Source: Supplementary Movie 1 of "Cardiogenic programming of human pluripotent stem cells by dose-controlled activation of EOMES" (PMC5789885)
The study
The authors remove or switch on EOMES in human embryonic stem cells (hESCs), adjust WNT signalling, and test what this does to differentiation, especially towards heart muscle.

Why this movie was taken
It shows a culture made with the doxycycline (DOX) protocol, in which DOX replaces the signalling factors of the standard cardiac protocol. The cells are EOMES TET-ON hESCs; from where the movie is cited, they are probably the HuES6-derived line lacking endogenous EOMES and carrying a DOX-inducible EOMES transgene. In the optimised protocol DOX is given for 3 days and a WNT inhibitor from 48 to 96 h. The culture is in 24-well format at day 14. Single view, no panels; no fluorescent marker is described for this movie, and the colours are not said to report anything. Imaging mode, frame interval and scale are not stated; no clock or scale bar is visible in the frames supplied.

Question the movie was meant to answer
What does the day-14 culture look like, and is there any movement in it; if so, where and with what pattern over time?

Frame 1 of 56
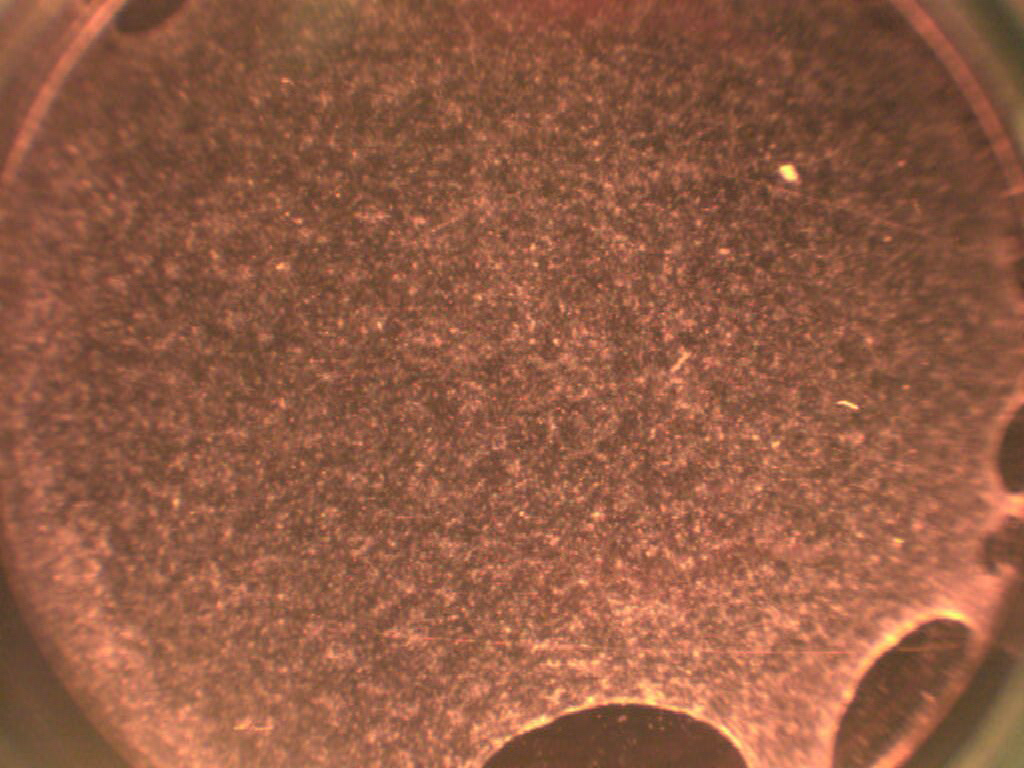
By day 14, the hESC-derived cells have formed a nearly continuous tissue across the well, seen here unlabelled by the light it scatters. EOMES, a T-box transcription factor, normally acts as pluripotent cells enter mesendoderm and helps launch the cardiac mesoderm programme through genes such as MESP1. In this culture a DOX pulse drives the EOMES transgene in place of added signalling factors, and later WNT inhibition should steer mesoderm toward heart muscle. If that worked, cardiomyocytes would fire action potentials, release calcium and shorten their sarcomeres, with gap junctions spreading excitation from cell to cell. The movie therefore asks whether the tissue moves, and whether it does so in separate patches or as one coupled sheet.

The sheet is dense and finely granular, without obvious separate colonies at this magnification. Near the well wall it has opened into smooth, rounded gaps with bright, probably thickened rims, and narrow tissue bridges between gaps still reach the wall. Such arcs suggest a cohesive sheet under tension that has pulled away between anchor points, though patchy attachment or cell loss could have started the gaps. Tension alone does not identify cardiomyocytes, since stromal cells also pull, and one still frame cannot show beating.

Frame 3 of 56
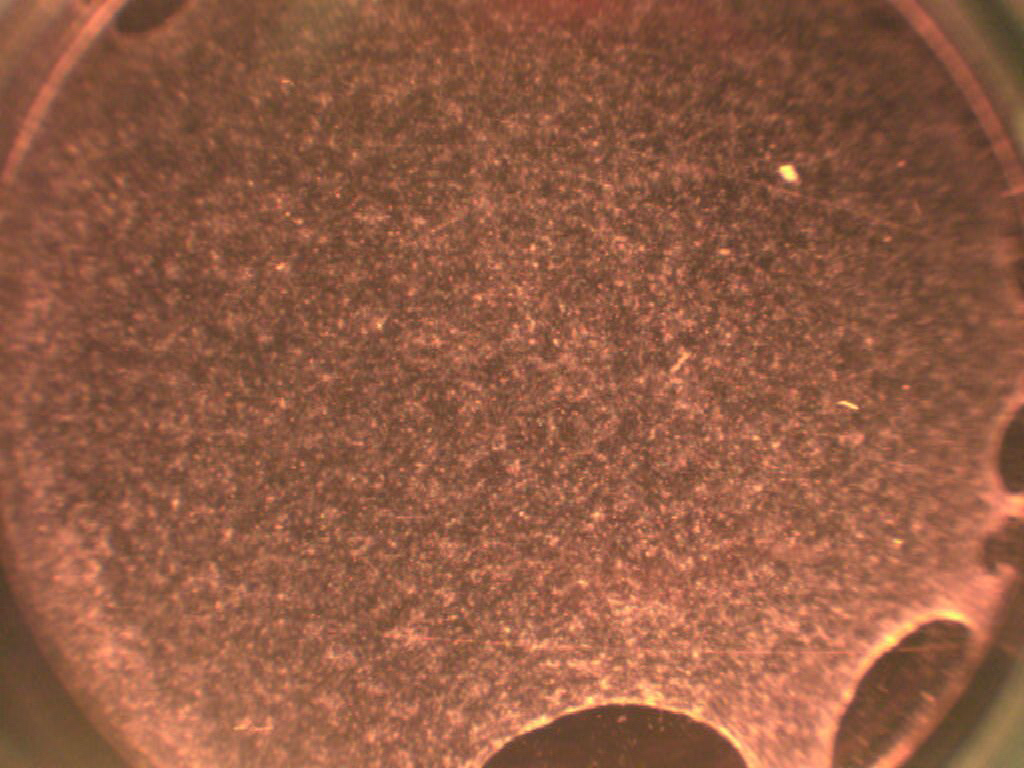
The tissue is already moving when the movie starts, though the shifts are too small to catch by eye. In the part of the sheet between the largest gap and the thicker wall band, neighbouring grains draw together in one curved strip and spread apart in the next, while the well wall keeps still. That is shortening beside stretch, as muscle cells give when they pull on relaxed neighbours. The neck of tissue between the two large gaps also starts to slide toward the wall.

If these cells are cardiomyocytes, calcium has activated myosin in the shortening strip and not in the stretched one, so the sheet is not contracting all at once. Three frames show a difference between places, not yet a rhythm, and the first frame is a poor reference because the picture is coded differently there. The free gap rims and the neck remain good places to see what the next frames add.

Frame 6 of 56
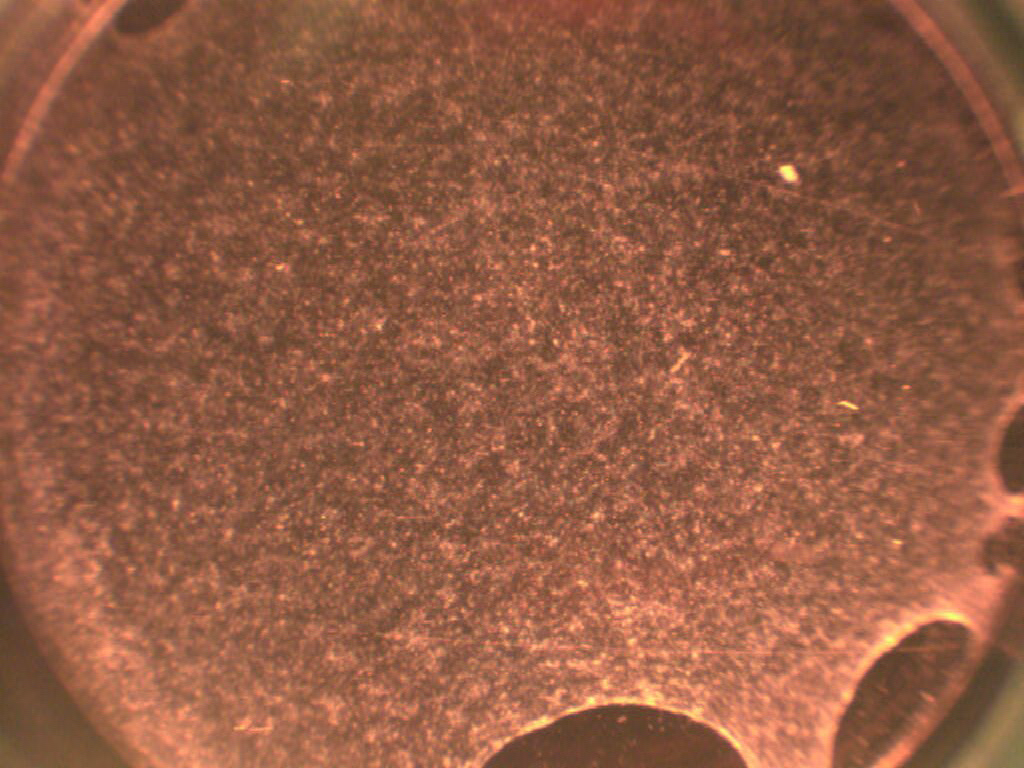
The tissue carries a moving contraction: the curved strips of shortening and stretch between the largest gap and the thicker wall band close into rings and shift outward from a centre there. The neck between the two large gaps slides toward the wall by about a thousandth of the well's width, roughly 15 micrometres if this is a standard 24-well plate. The wall itself does not follow, so neither a bumped stage nor a drifting camera explains it.

A strip that moves through the sheet while individual grains travel only micrometres is what a spreading beat looks like. Cells shorten as excitation reaches them, stretch the neighbours that are not yet active, and are stretched in turn as they relax. In cardiomyocytes, gap junctions would pass the excitation on. The stretched strips need not be doing anything active; in other stem-cell-derived heart sheets, relaxed regions are probably also pulled out passively by contracting ones (PMC7511828).

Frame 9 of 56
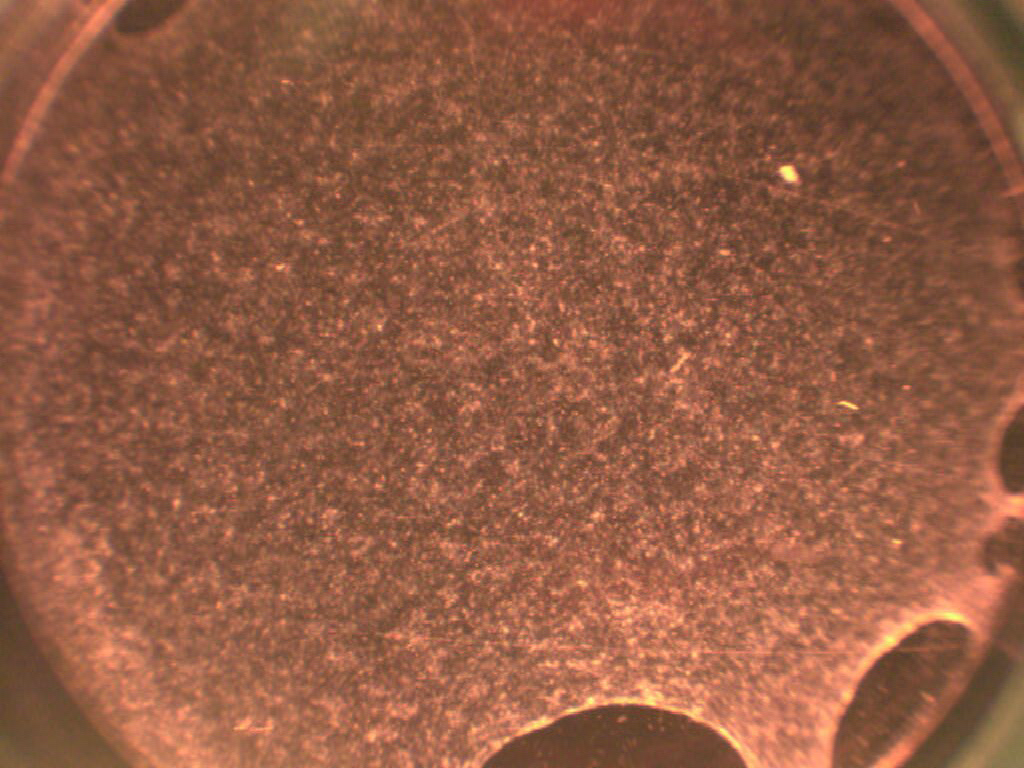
The tissue next to the wave's centre switches from stretched to shortened, while the ring of stretch that surrounded it moves on outward. The new shortening is not a ring: it lies on one side of the centre, and the stretch beside it curls into a hook. The neck between the two large gaps has reached the wall-ward end of its travel and stays there.

A simple pacemaker spot should send out closed rings. A hook with a free inner end suggests that excitation spreads easily on one side of the centre and is slowed or blocked on the other, which is how a spiral wave can begin or be maintained. Far from here, across the well from the thicker wall band, the tissue shortens too, weakly, and close to frame 9. The sheet is therefore active on both sides of the well, although these frames do not show how the two are linked.

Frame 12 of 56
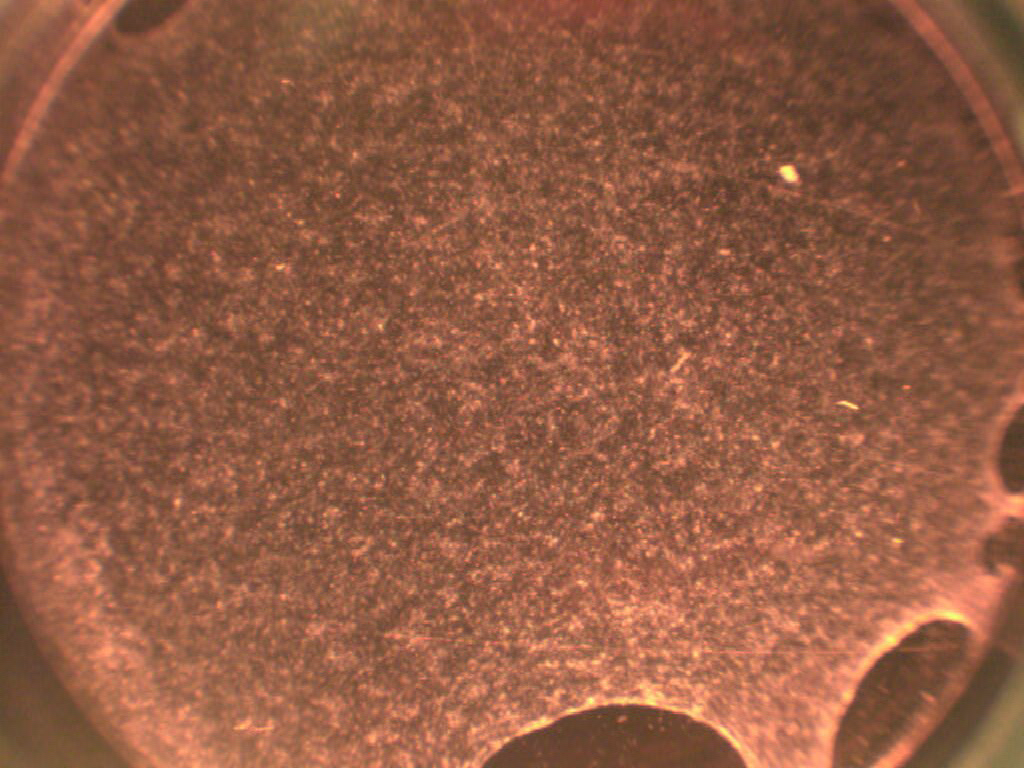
The neck between the two large gaps reverses and slides back toward the middle of the well, giving up most of its earlier wall-ward travel. This is the return stroke that a beating tissue should show: cells pulled one way are released, or are pulled back by others whose turn has come. The rim of the largest gap facing that neck moves back with it.

Between the largest gap and the thicker wall band, shortening deepens beside the wave's centre and the hook of stretch around it grows. The previous ring has moved farther out, at roughly a hundredth of the well's width per frame, and no patch beats by itself outside the pattern. Pull, release and spread together point to coupled muscle, probably cardiomyocytes, and not to stromal cells, which usually contract slowly and do not pass a fast wave along.

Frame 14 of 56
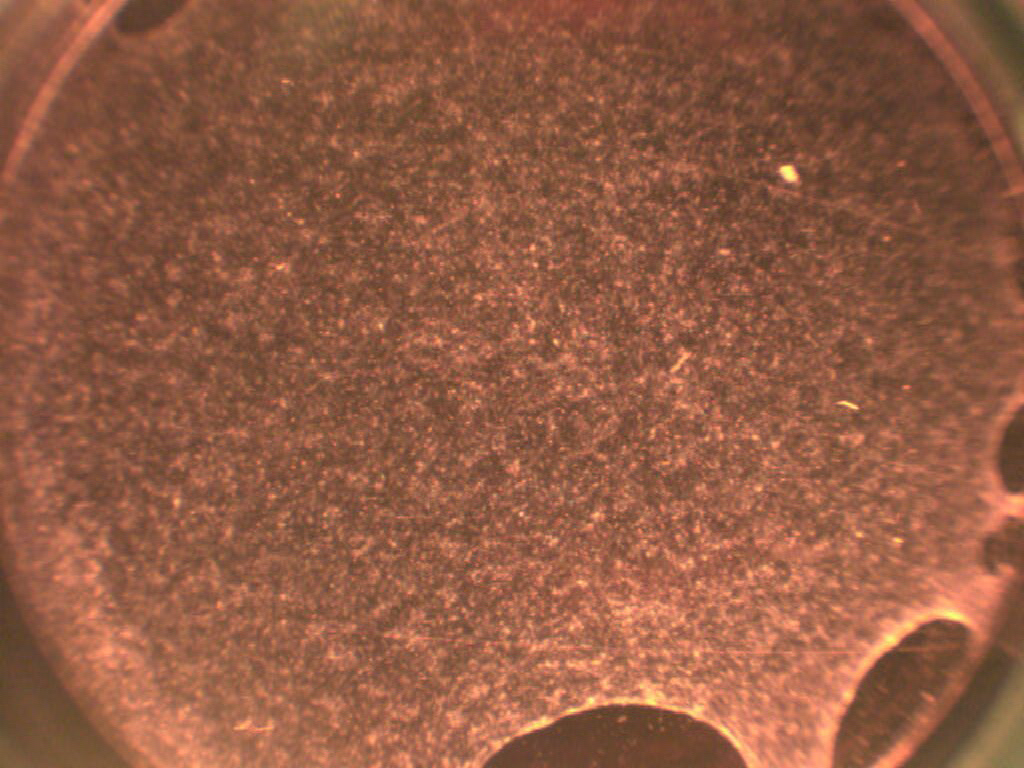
The neck between the two large gaps completes its slide toward the middle of the well, and the facing rim of the largest gap goes with it. The whole excursion from the wall-ward end is now a little over two thousandths of the well's width, probably a few tens of micrometres. That is small against the view, which is why the sheet looks still at a glance.

Beside the wave's centre, between the largest gap and the thicker wall band, the tissue stays shortened while the hook of stretch around it opens and moves outward. Cells there have now been shortened for several frames, so their release is late compared with the tissue farther out, where shortening passes in a narrow band. A slow decline of calcium could do this, and so could repeated pulls by neighbours; on rigid plastic, stem-cell-derived sheets often shorten in several phases although their action potentials are alike (PMC9299844).

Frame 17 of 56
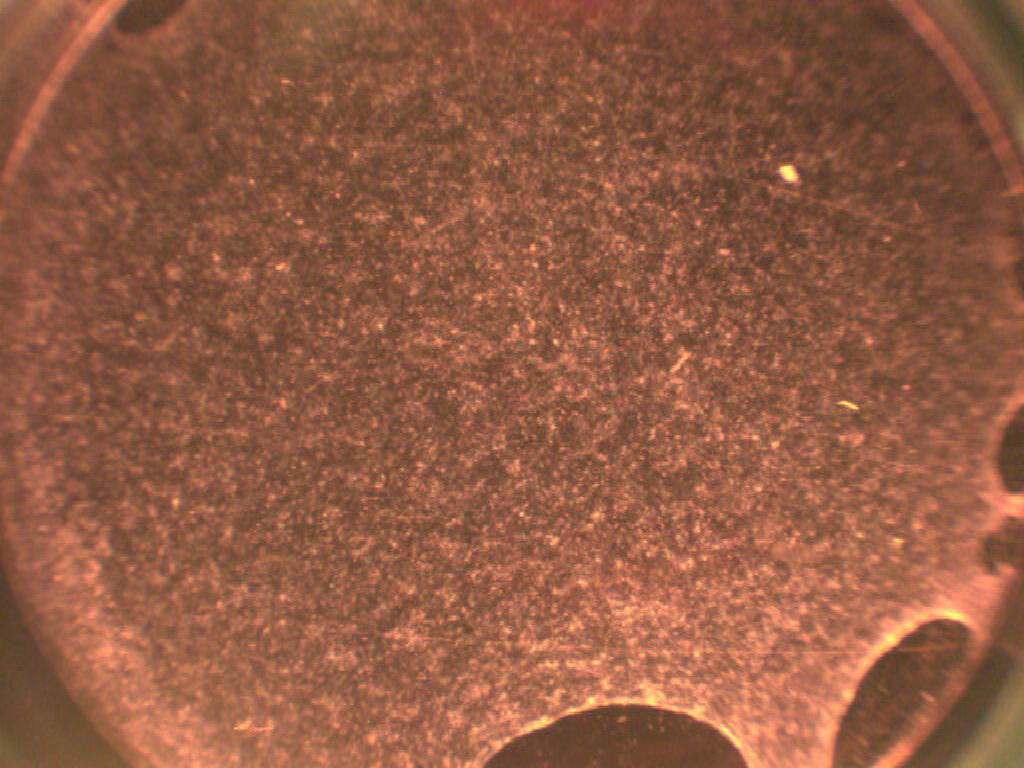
The neck between the two large gaps turns round: it reaches its farthest point toward the middle of the well near frame 16 and starts back. The tissue has thus gone from one end of its travel to the other, and the grain between the gaps has been carried along in a shared direction.

The tissue beside the wave's centre remains shortened, and a curved band of stretch lies round it, open on the side toward the thicker wall band. The free lower end of that band is bending clockwise, as seen in the movie, round the shortened patch. A wave whose end turns back toward its own origin is the geometry of re-entry, in which excitation circles through cells that have just recovered and needs no pacemaker. These frames show only part of such a turn, so a pacemaker spot beside a slowly conducting patch is still possible.

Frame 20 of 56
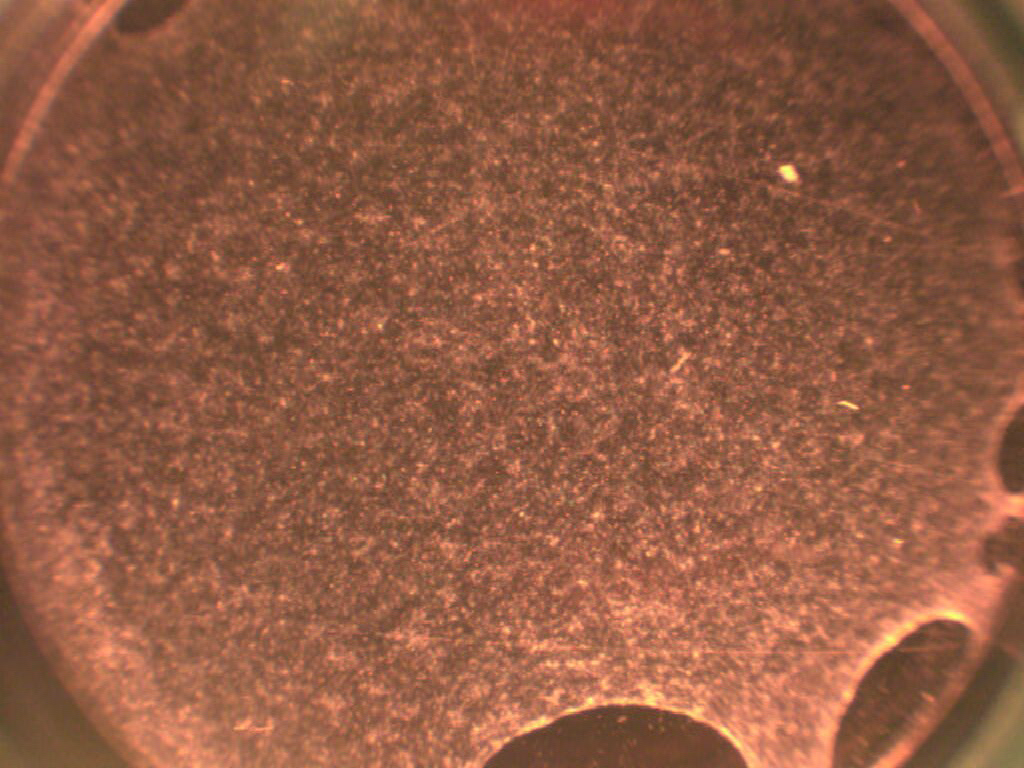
The neck between the two large gaps moves back toward the wall and recovers most of the distance to its middle position. On the far side of the largest gap from the wave's centre, the band of shortening crossing the neck is at its strongest near frame 20, which fits a wave arriving there and pulling the tissue along.

Beside the wave's centre the cells are still shortened, now for about twelve frames, and the curved band of stretch has expanded away from them. The centre and the neck are therefore at different stages of the cycle at the same instant. That is hard to explain by vibration or by the medium swaying, which would move all regions together, and it is what slow cell-to-cell conduction gives. The fine grain is redrawn in a step near the end of this stretch by the file's compression, but the movement runs smoothly through it.

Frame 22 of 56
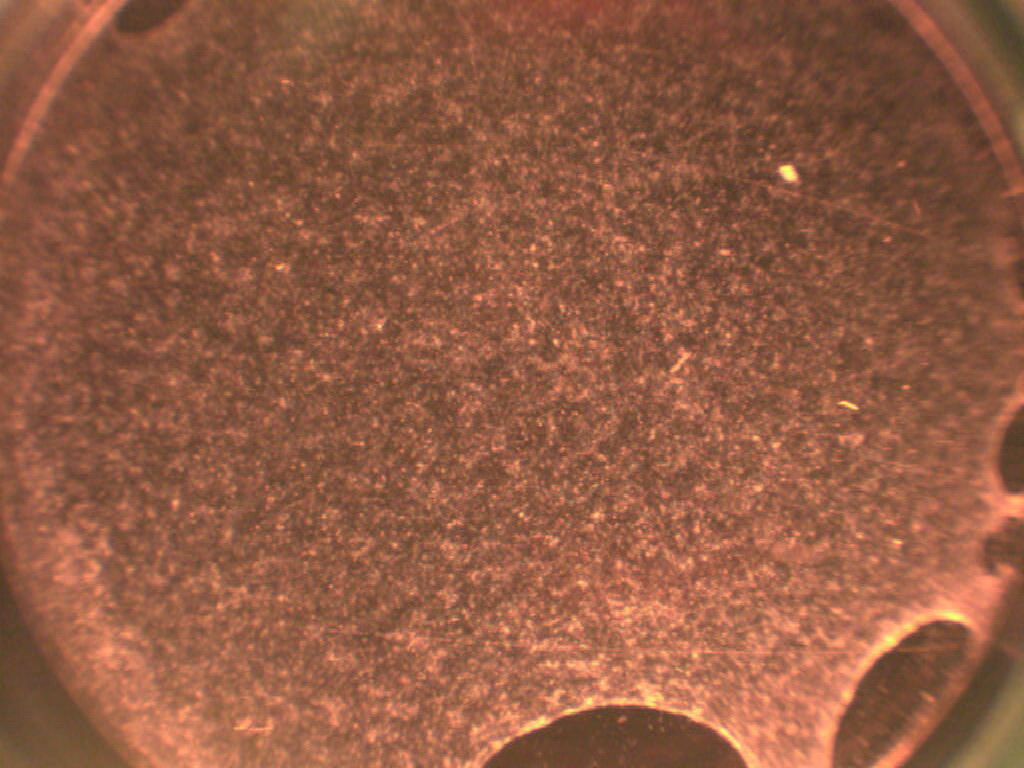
The tissue starts another cycle: the neck between the two large gaps slides quickly toward the wall, repeating the stroke seen near frame 4, about 18 frames earlier. The rim of the largest gap facing it makes the same move. A repeated stroke with the same direction and size is good evidence of beating.

Beside the wave's centre, the long shortening now gives way. The end of the stretched band has curled clockwise round the shortened patch and turns in toward the centre, while the shortening itself spreads outward as a broad, comma-shaped band. As the wave's own tail comes back to where it started, a cycle could restart there without a separate pacemaker. Stretch spreading in from the edge could look similar, since what I can follow is strain and not voltage. The opposite side of the well keeps its own small rhythm of shortening and release.

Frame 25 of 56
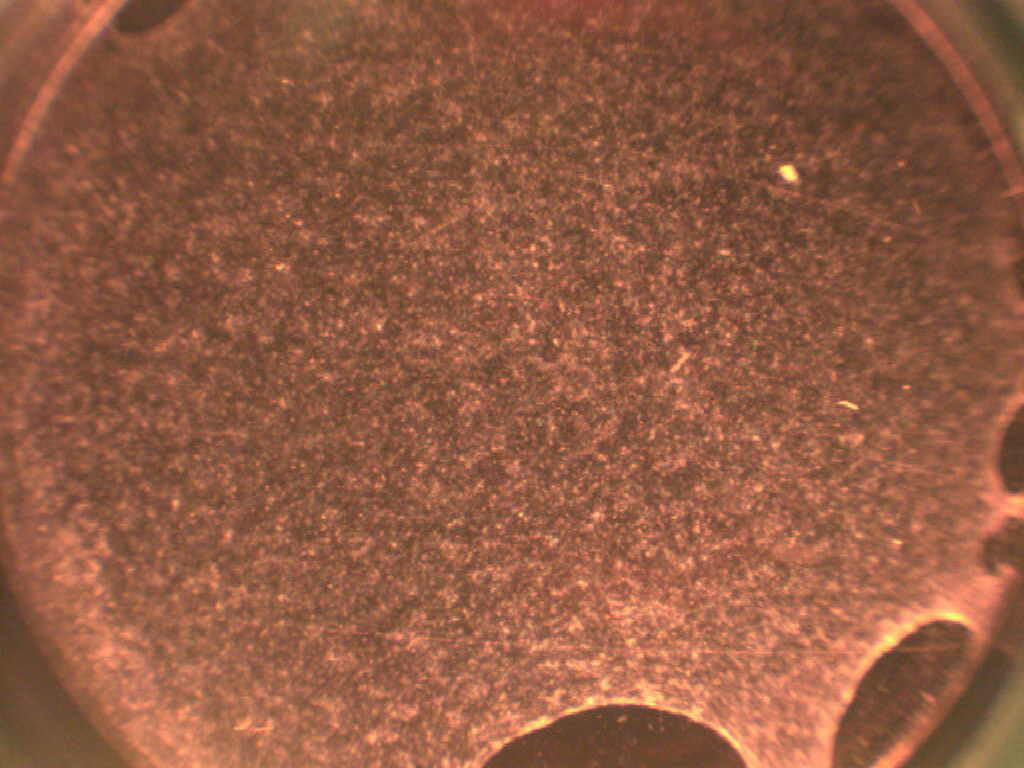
The inner end of the stretched band reaches the wave's centre, and the tissue there is stretched again after its long shortening. Around it, the shortening has become a thick ring, open toward the largest gap and the thicker wall band, moving outward. One full cycle at the centre has therefore taken about 22 frames, from its last stretch near frame 3.

The neck between the two large gaps stays near the wall-ward end of its travel, as it did around frames 6 to 9. Its cycle is close to 18 frames, shorter than this turn at the centre. If a single source drove both places in lockstep the two would match, so either the centre is irregular or the neck also takes waves from elsewhere. Irregular turning is common where excitation circles through immature, unevenly coupled heart muscle, because each lap depends on how far the cells ahead have recovered.

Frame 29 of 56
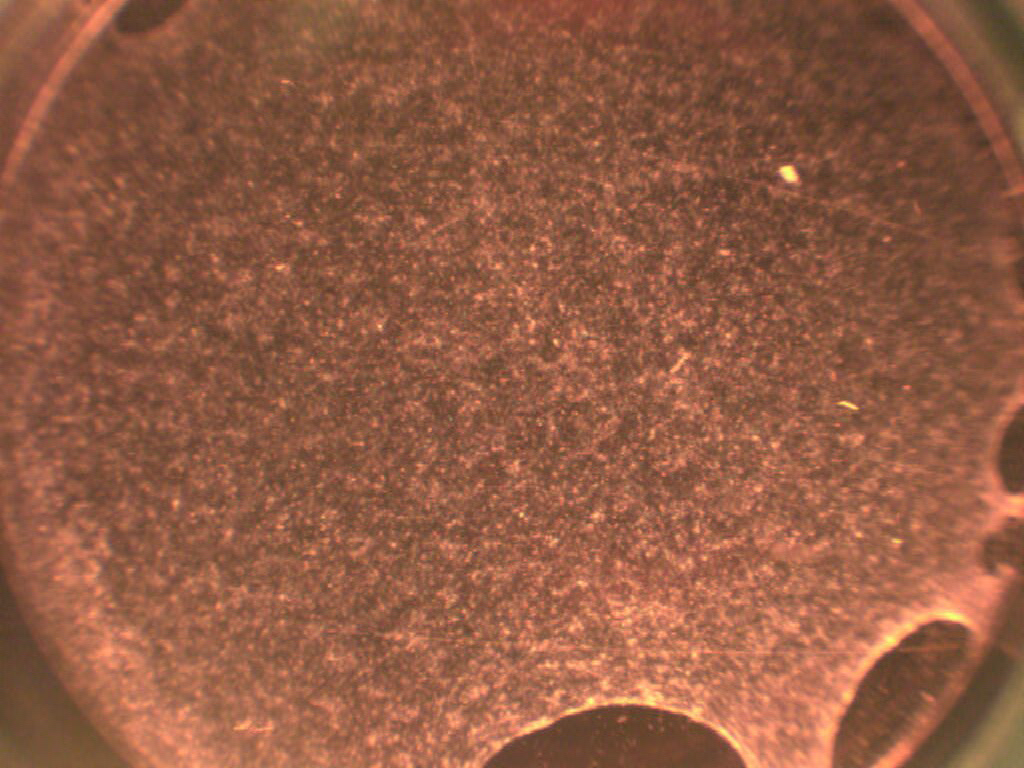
The wave's centre sends out its next front: the spot of stretch there detaches, lengthens into a hook and begins to spread, while the ring of shortening ahead of it moves on toward the middle of the well. The neck between the two large gaps starts back toward the middle, on schedule with its earlier cycle.

Across the well the picture differs. Shortening there travels the other way, from near the well edge opposite the large gaps toward the middle and toward the wall with the small side gaps. It peaks near frame 27, again about 18 frames after its last peak. The sheet thus holds at least two sources of waves, the hook near the thicker wall band and another near the opposite edge or outside the view. Where waves from both meet, each should stop, since the cells behind a front are briefly unable to fire again; the strain shows them meeting between the hook and the middle of the sheet.

